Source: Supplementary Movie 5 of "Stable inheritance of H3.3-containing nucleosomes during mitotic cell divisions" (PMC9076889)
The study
The authors put a SNAP tag on histone H3.1 or H3.3 at the endogenous gene in mouse embryonic stem cells, label the existing tagged protein with a fluorescent dye, wash the dye out, and follow the labelled (parental) histone in single living cells through the cell cycle, in wild-type cells and in mutants of replication proteins and histone chaperones.

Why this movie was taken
It is the Mcm2-2A single mutant in the H3.1 series, filmed alongside wild-type, Pole4 KO and double-mutant cells. Mcm2 is a subunit of the replicative helicase; the 2A mutation affects its histone binding. Red is TMR on H3.1-SNAP made before or during the 30 min labelling; H3.1-SNAP made later carries no dye. One panel, one channel. Spinning-disk confocal; each frame is a maximum projection of a 21 µm z-series (3 µm steps). Imaging began at least 4 h after labelling, with frames every 20 min for up to 16 h; no clock is printed. Scale bar 10 µm.

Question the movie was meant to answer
In Mcm2-2A cells, what happens to the amount and distribution of labelled H3.1 in a cell and its daughters over a cell cycle?

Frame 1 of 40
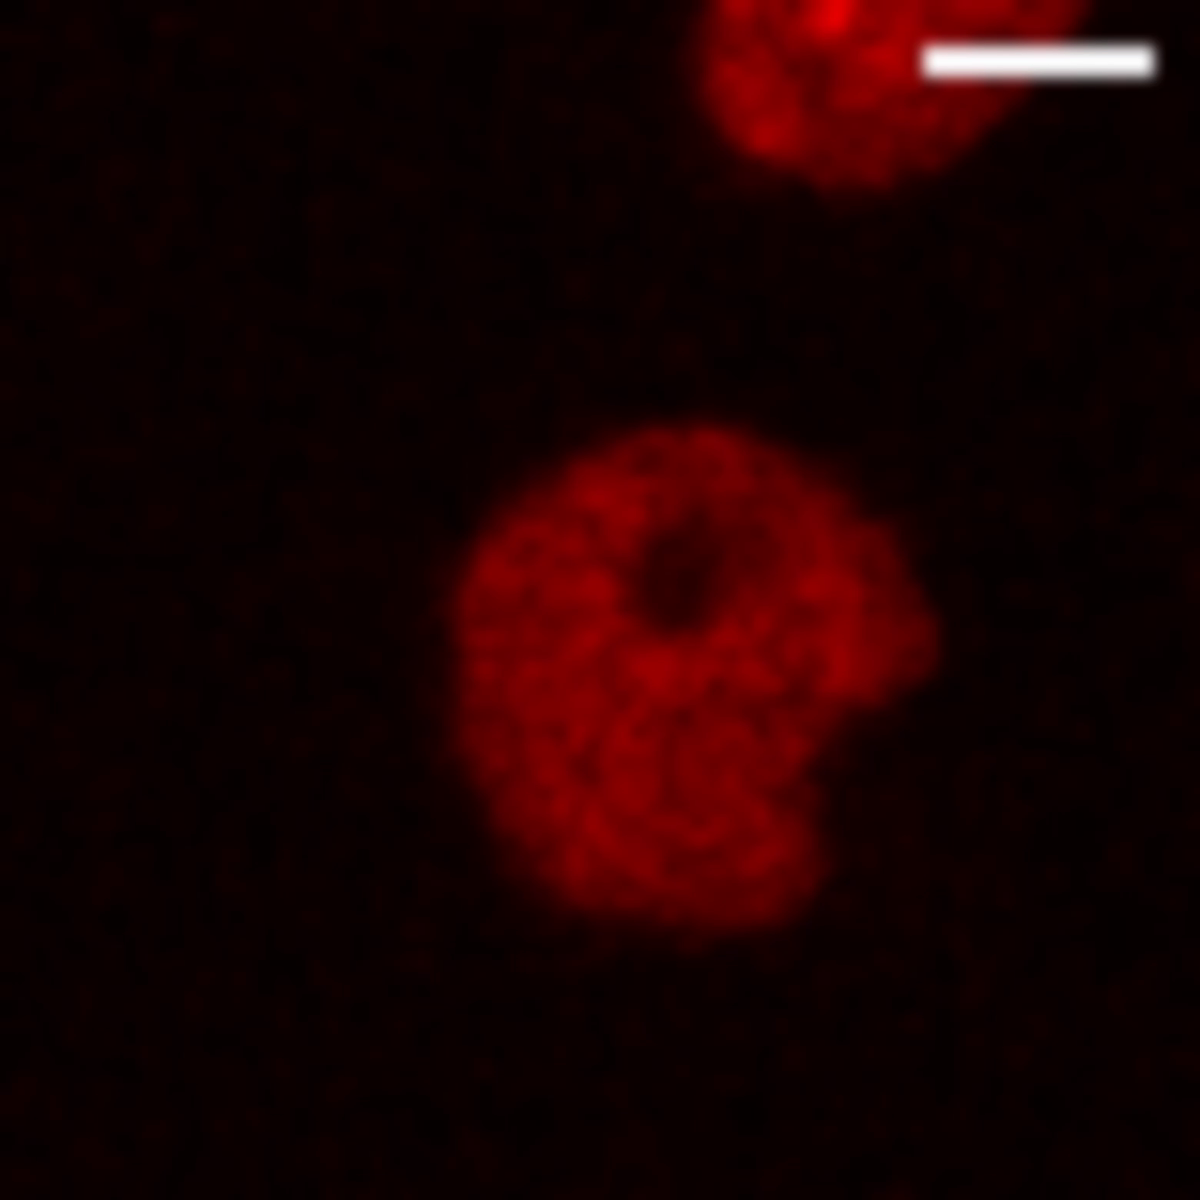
The system is the nucleus of a living Mcm2-2A mouse embryonic stem cell, seen through its parental H3.1. H3.1 is the replication-coupled H3 variant: CAF-1 deposits new copies behind the fork, while old H3–H4 is passed on to the daughter strands. Mcm2, at the front of the helicase, binds old H3–H4 and, from other work, helps deliver it to the lagging strand; Pole4 favours the leading strand. TMR marks only H3.1-SNAP made by the end of labelling, so newer histone is invisible. The test is whether a cell lacking normal Mcm2 histone binding keeps its old H3.1 through replication and how it divides it between daughters. Light microscopy cannot separate sister strands, so total signal is the readout.

The cell is now in interphase: TMR fills a broad nucleus, about 20 µm across, in a fine mottled pattern without condensed chromosomes, so labelled H3.1 is spread through the chromatin. The dark hole is probably a nucleolus, poor in chromatin, and one side of the nucleus is deeply indented. The surroundings are nearly dark, consistent with nuclear histone and good dye washout. A partly visible neighbour is brighter, perhaps reflecting its inherited histone load or cycle stage. G1, S and G2 cannot be distinguished here.

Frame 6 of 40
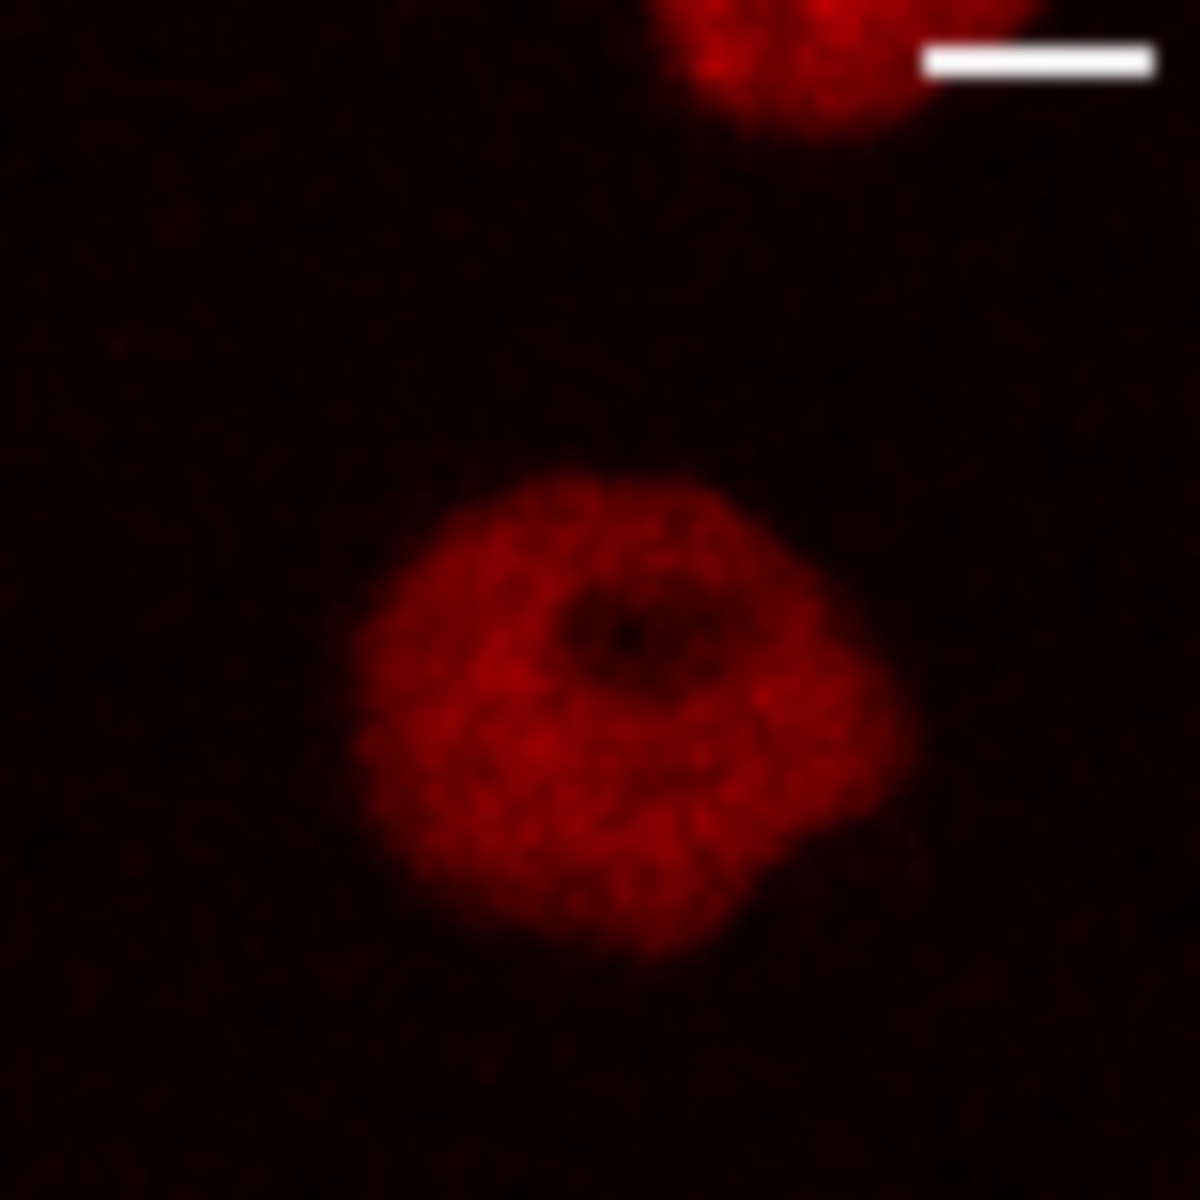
The cell stays in interphase for these roughly 100 minutes and keeps its parental H3.1 in chromatin: TMR still fills the nucleus in the same fine mottle, at nearly the same brightness, with no condensed chromosomes. Bound H3–H4 normally exchanges very slowly outside replication, so a steady signal is expected in G1 or G2. If forks were active, it would mean no large, rapid loss despite impaired Mcm2 binding, but the movie has no S-phase marker, and a loss of a few percent could not be seen.

What does change is the nucleus as a body. It appears to rock: about 40 minutes in, notch, presumed nucleolus and mottle have swung together by roughly 25°, and 20 minutes later they have swung back by a similar amount. It also deforms, because the indentation flattens during the swing, deepens again and is shallow now. Embryonic stem cell nuclei are soft, with little lamin A, and probably yield to cytoskeletal forces or pressure from something beside them. The presumed nucleolus now looks broader and elongated, which could reflect reshaping or tilt.

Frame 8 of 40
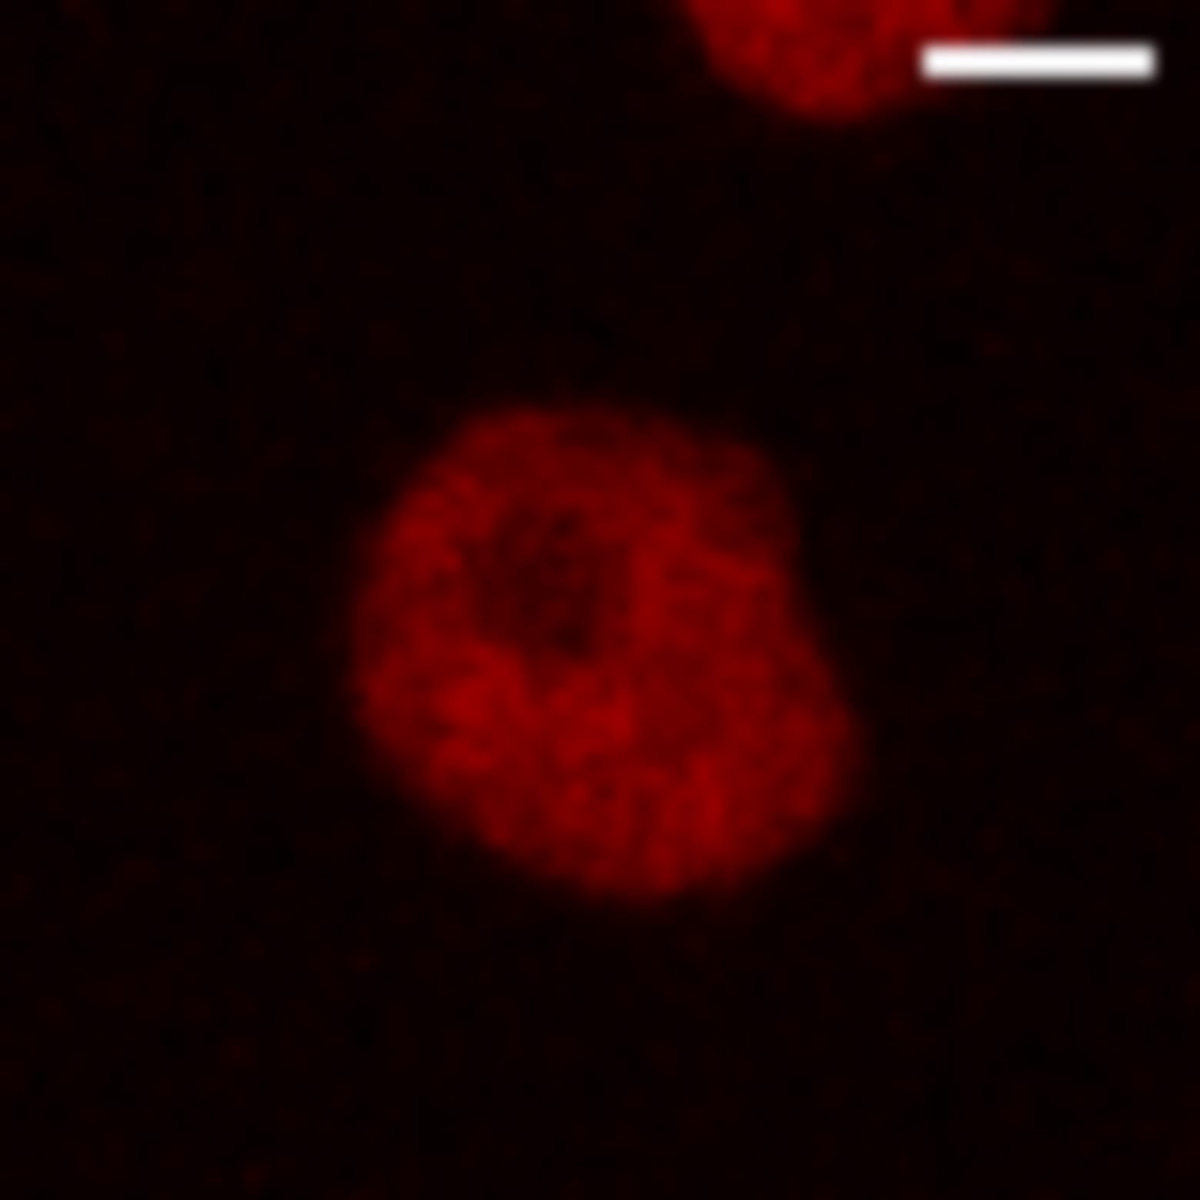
The nucleus probably turned within these 40 minutes while keeping its parental H3.1. The indentation first deepens into a sharp notch, leaving a lobe beside it. By now a shallower concavity lies further round the nuclear edge, and the presumed nucleolus has shifted around the nucleus in the same direction by a similar angle, a few tens of degrees. That shared movement favours rotation of the nucleus, or of the whole cell, over reshaping alone, although one notch could have filled while another formed. In other cells, dynein pulling through LINC complexes can rotate nuclei; the cytoskeleton is not labelled here, so the driver is a guess.

TMR remains spread through the chromatin at similar brightness, with the mottle perhaps slightly coarser but no separate chromosomes. The cell is therefore still in interphase, with no visible prophase condensation and no obvious loss of old H3.1. This still says little about inheritance at forks, since S phase is not marked.

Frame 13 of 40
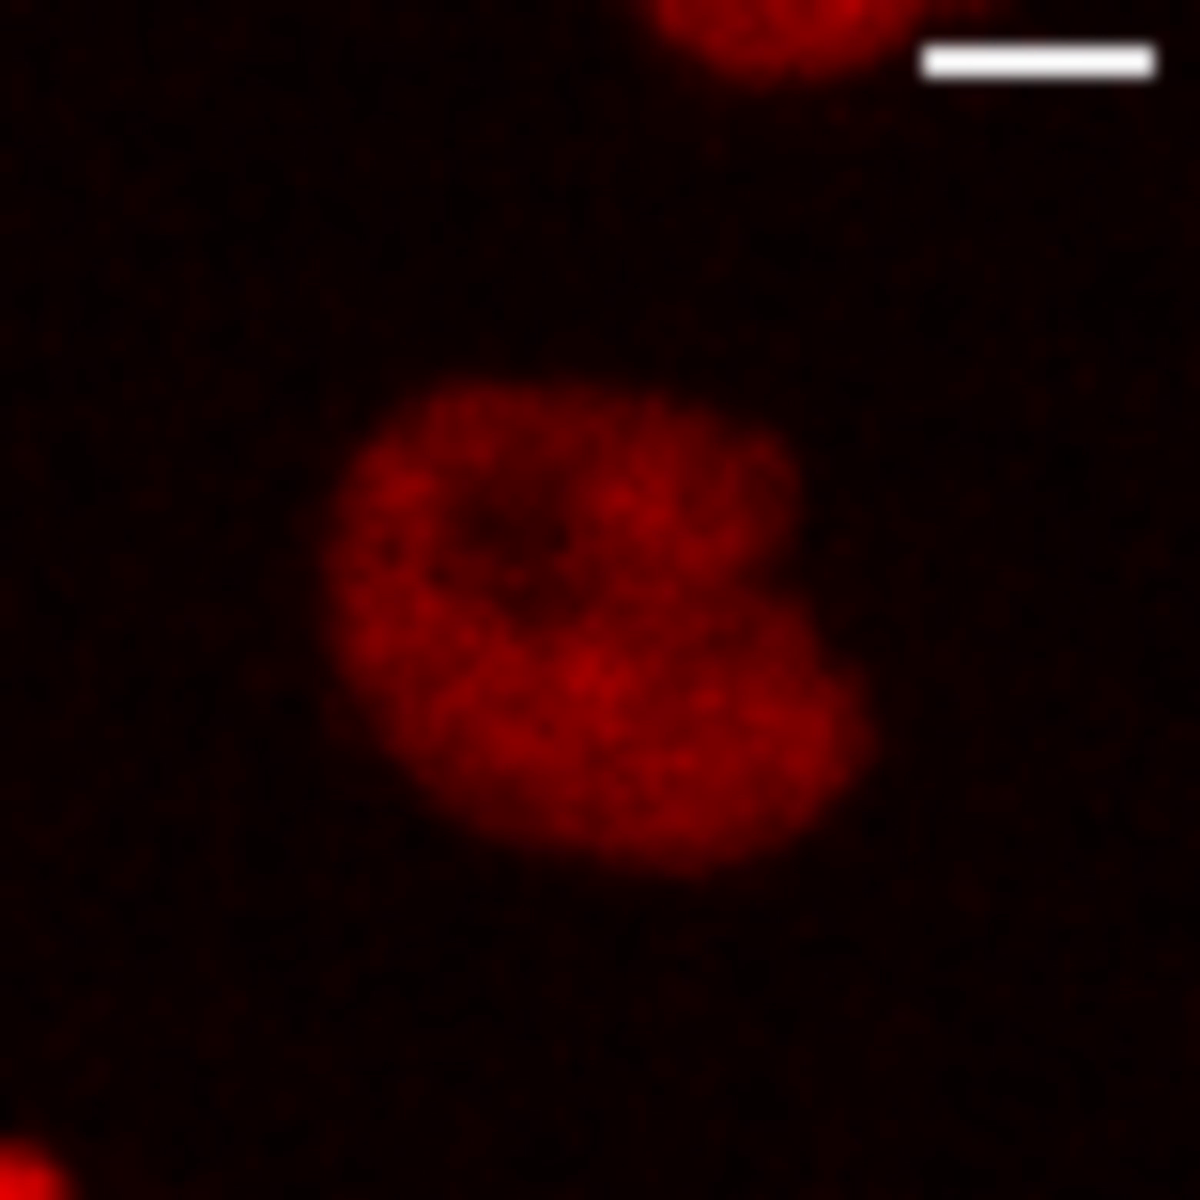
The cell is still in interphase after about four hours of imaging and still holds its parental H3.1 in chromatin: TMR fills the nucleus in a mottle of similar brightness, with no condensed chromosomes. In mouse embryonic stem cells, G1 and G2 usually last only a few hours each and S phase takes up much of the cycle, so some of this time was probably spent replicating. If so, forks with impaired Mcm2 histone binding are not causing wholesale loss of old H3.1, though a modest loss would escape the eye.

The nuclear envelope keeps yielding on one side. The concavity flattens as the adjoining lobe is drawn out to a blunt point, then folds into a sharp cleft over the last hour. The presumed nucleolus stays roughly in place, so the apparent rotation has not continued and local deformation explains this phase better. A neighbour moving or pressing nearby, or cytoskeletal pulling, could do this, but neither is visible.

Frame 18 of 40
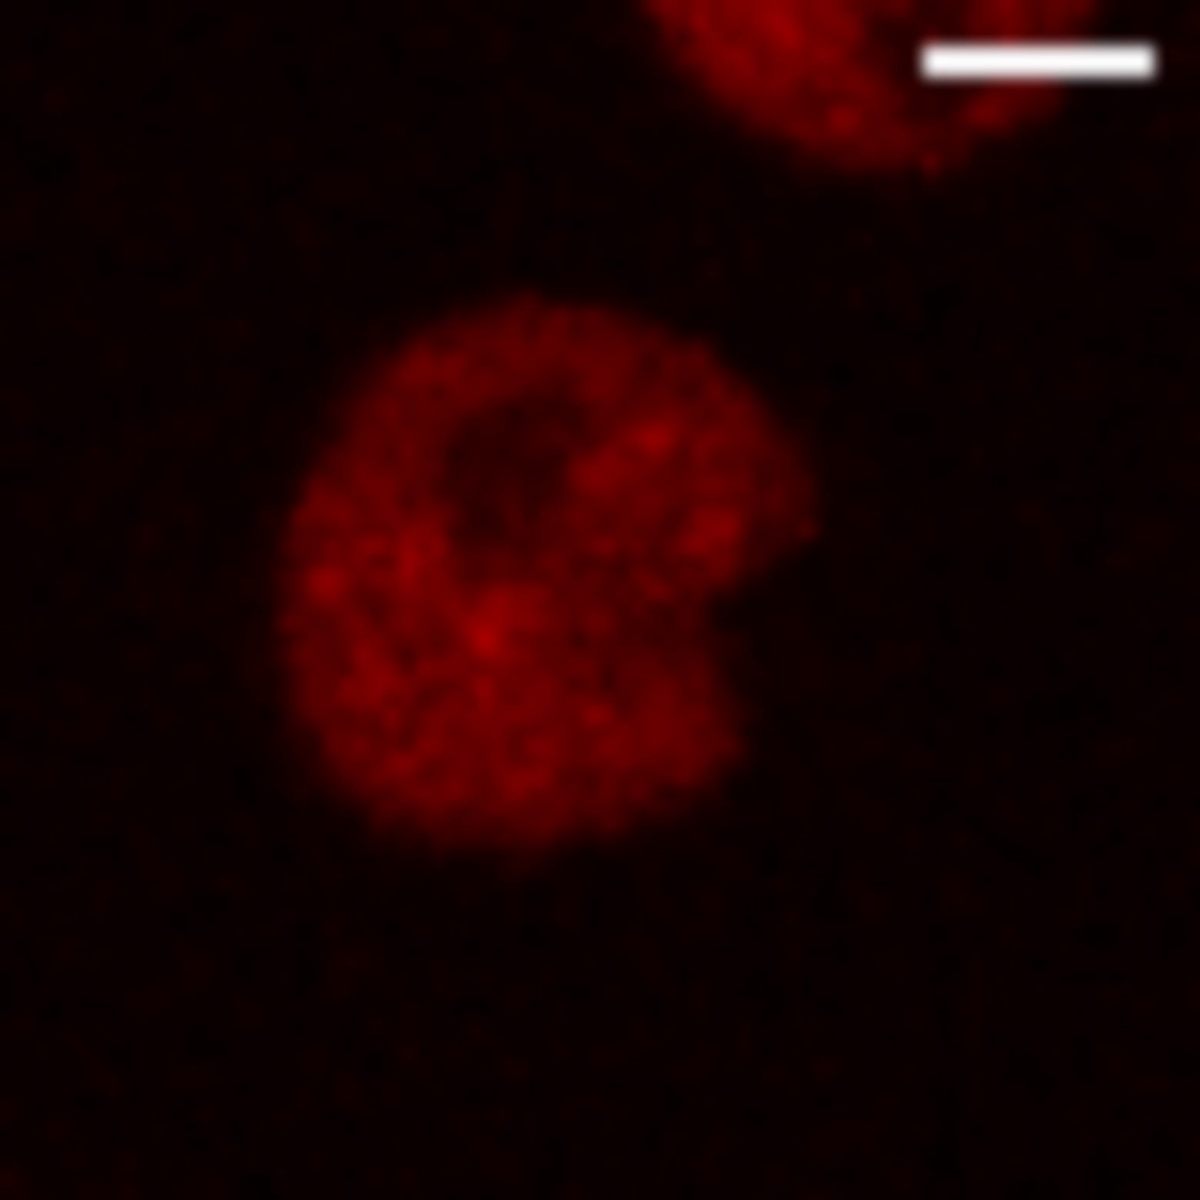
The cell remains in interphase for these further 100 minutes and still holds its parental H3.1 in chromatin. TMR marks the whole nucleus apart from the presumed nucleolus, with no condensed chromosomes. The nucleus looks rounder and covers about 8% more area, while TMR per area falls by about 11%. Summed over the nucleus the projected signal is almost unchanged, so the dimming is mostly the same histone spread more widely. Nuclear growth through S and G2 would do this, but so would flattening.

The nucleus also turns slowly: the notch and the presumed nucleolus move about 25–30° in the same sense, so the whole nucleus or cell rotates. The mottle has become a little more uneven. Brighter patches beside the nucleolus were already faintly visible and keep roughly the same relation to it, so they are probably dense heterochromatin, perhaps chromocentres, rather than the start of prophase.

The cleft shallows, then reopens into a wide notch beside a pointed lobe. The neighbouring nucleus moves further into view but stays separated by a dark gap, so direct nuclear contact is not the cause; unlabelled cytoplasm or cytoskeleton may be.

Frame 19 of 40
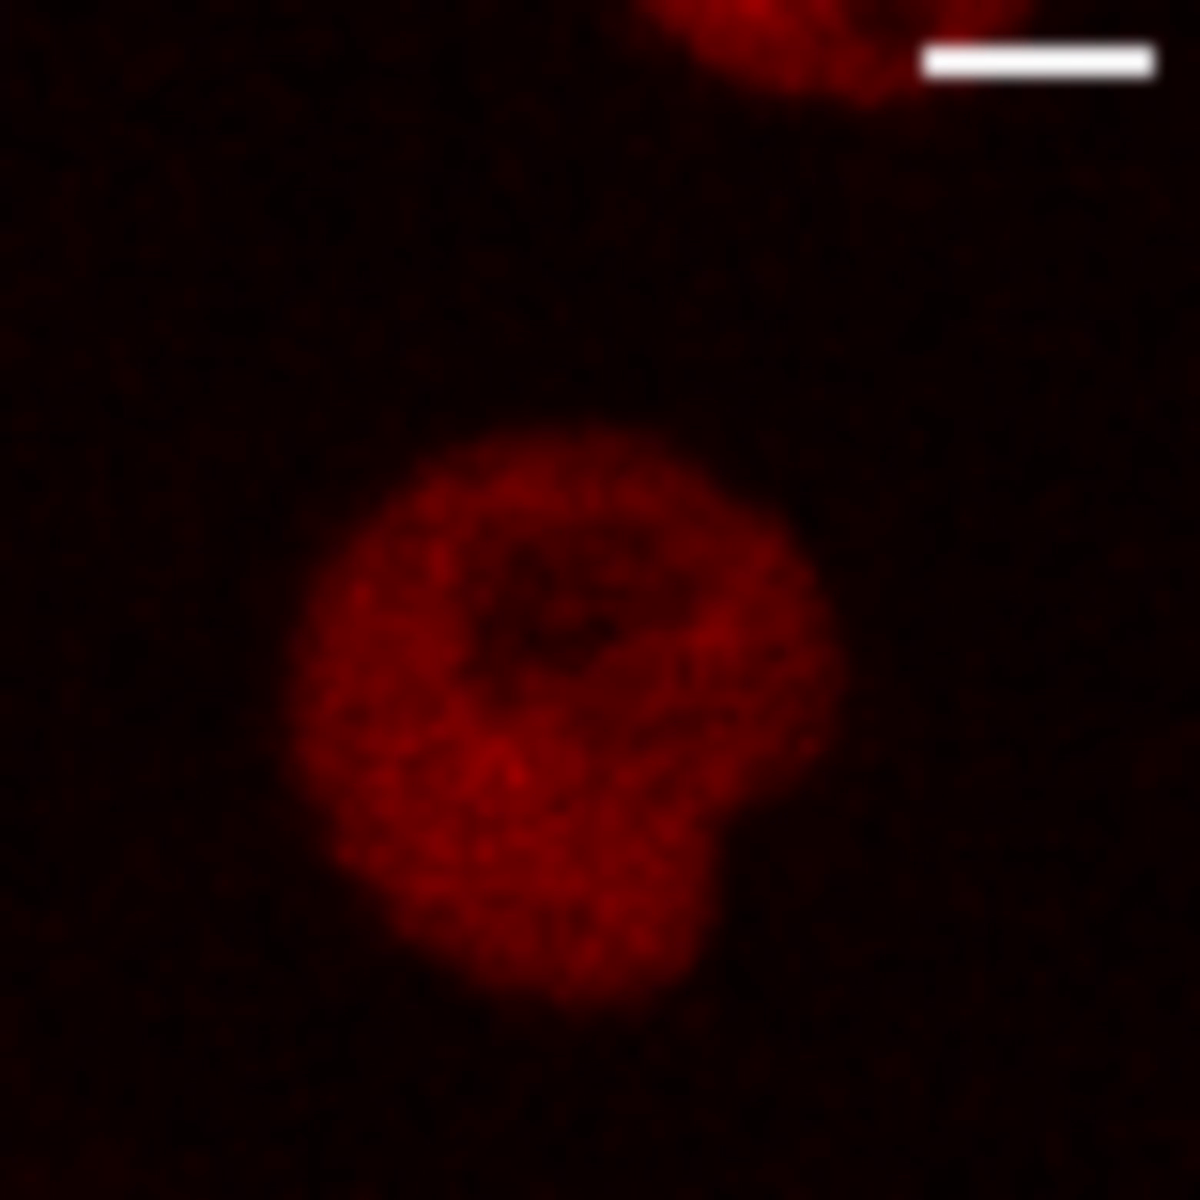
The cell has moved within its surroundings in 20 minutes while staying in interphase. Its nucleus shifts about 6 µm away from the neighbouring nucleus, which moves the opposite way, so the gap between them widens by several micrometres. Stage drift alone would carry both nuclei the same way, so the cells, or the nuclei within them, probably moved apart. Embryonic stem cells rearrange constantly within colonies, but without a membrane marker the driver is unknown.

The nucleus turns as it moves: notch and presumed nucleolus shift around it in the same sense by about 15–25°. It is reshaped too, as the notch opens to a shallower angle and the lobe beyond it lengthens. The presumed nucleolus now looks wider, with faint TMR across it. Nucleolar reshaping or fusion could cause this, but so could tilting or flattening of the nucleus, which changes what overlaps in the projection.

Parental H3.1 remains throughout the chromatin without clear loss. The brighter patches have softened, though those flanking the nucleolus are still recognisable, which supports heterochromatin rather than the onset of prophase.

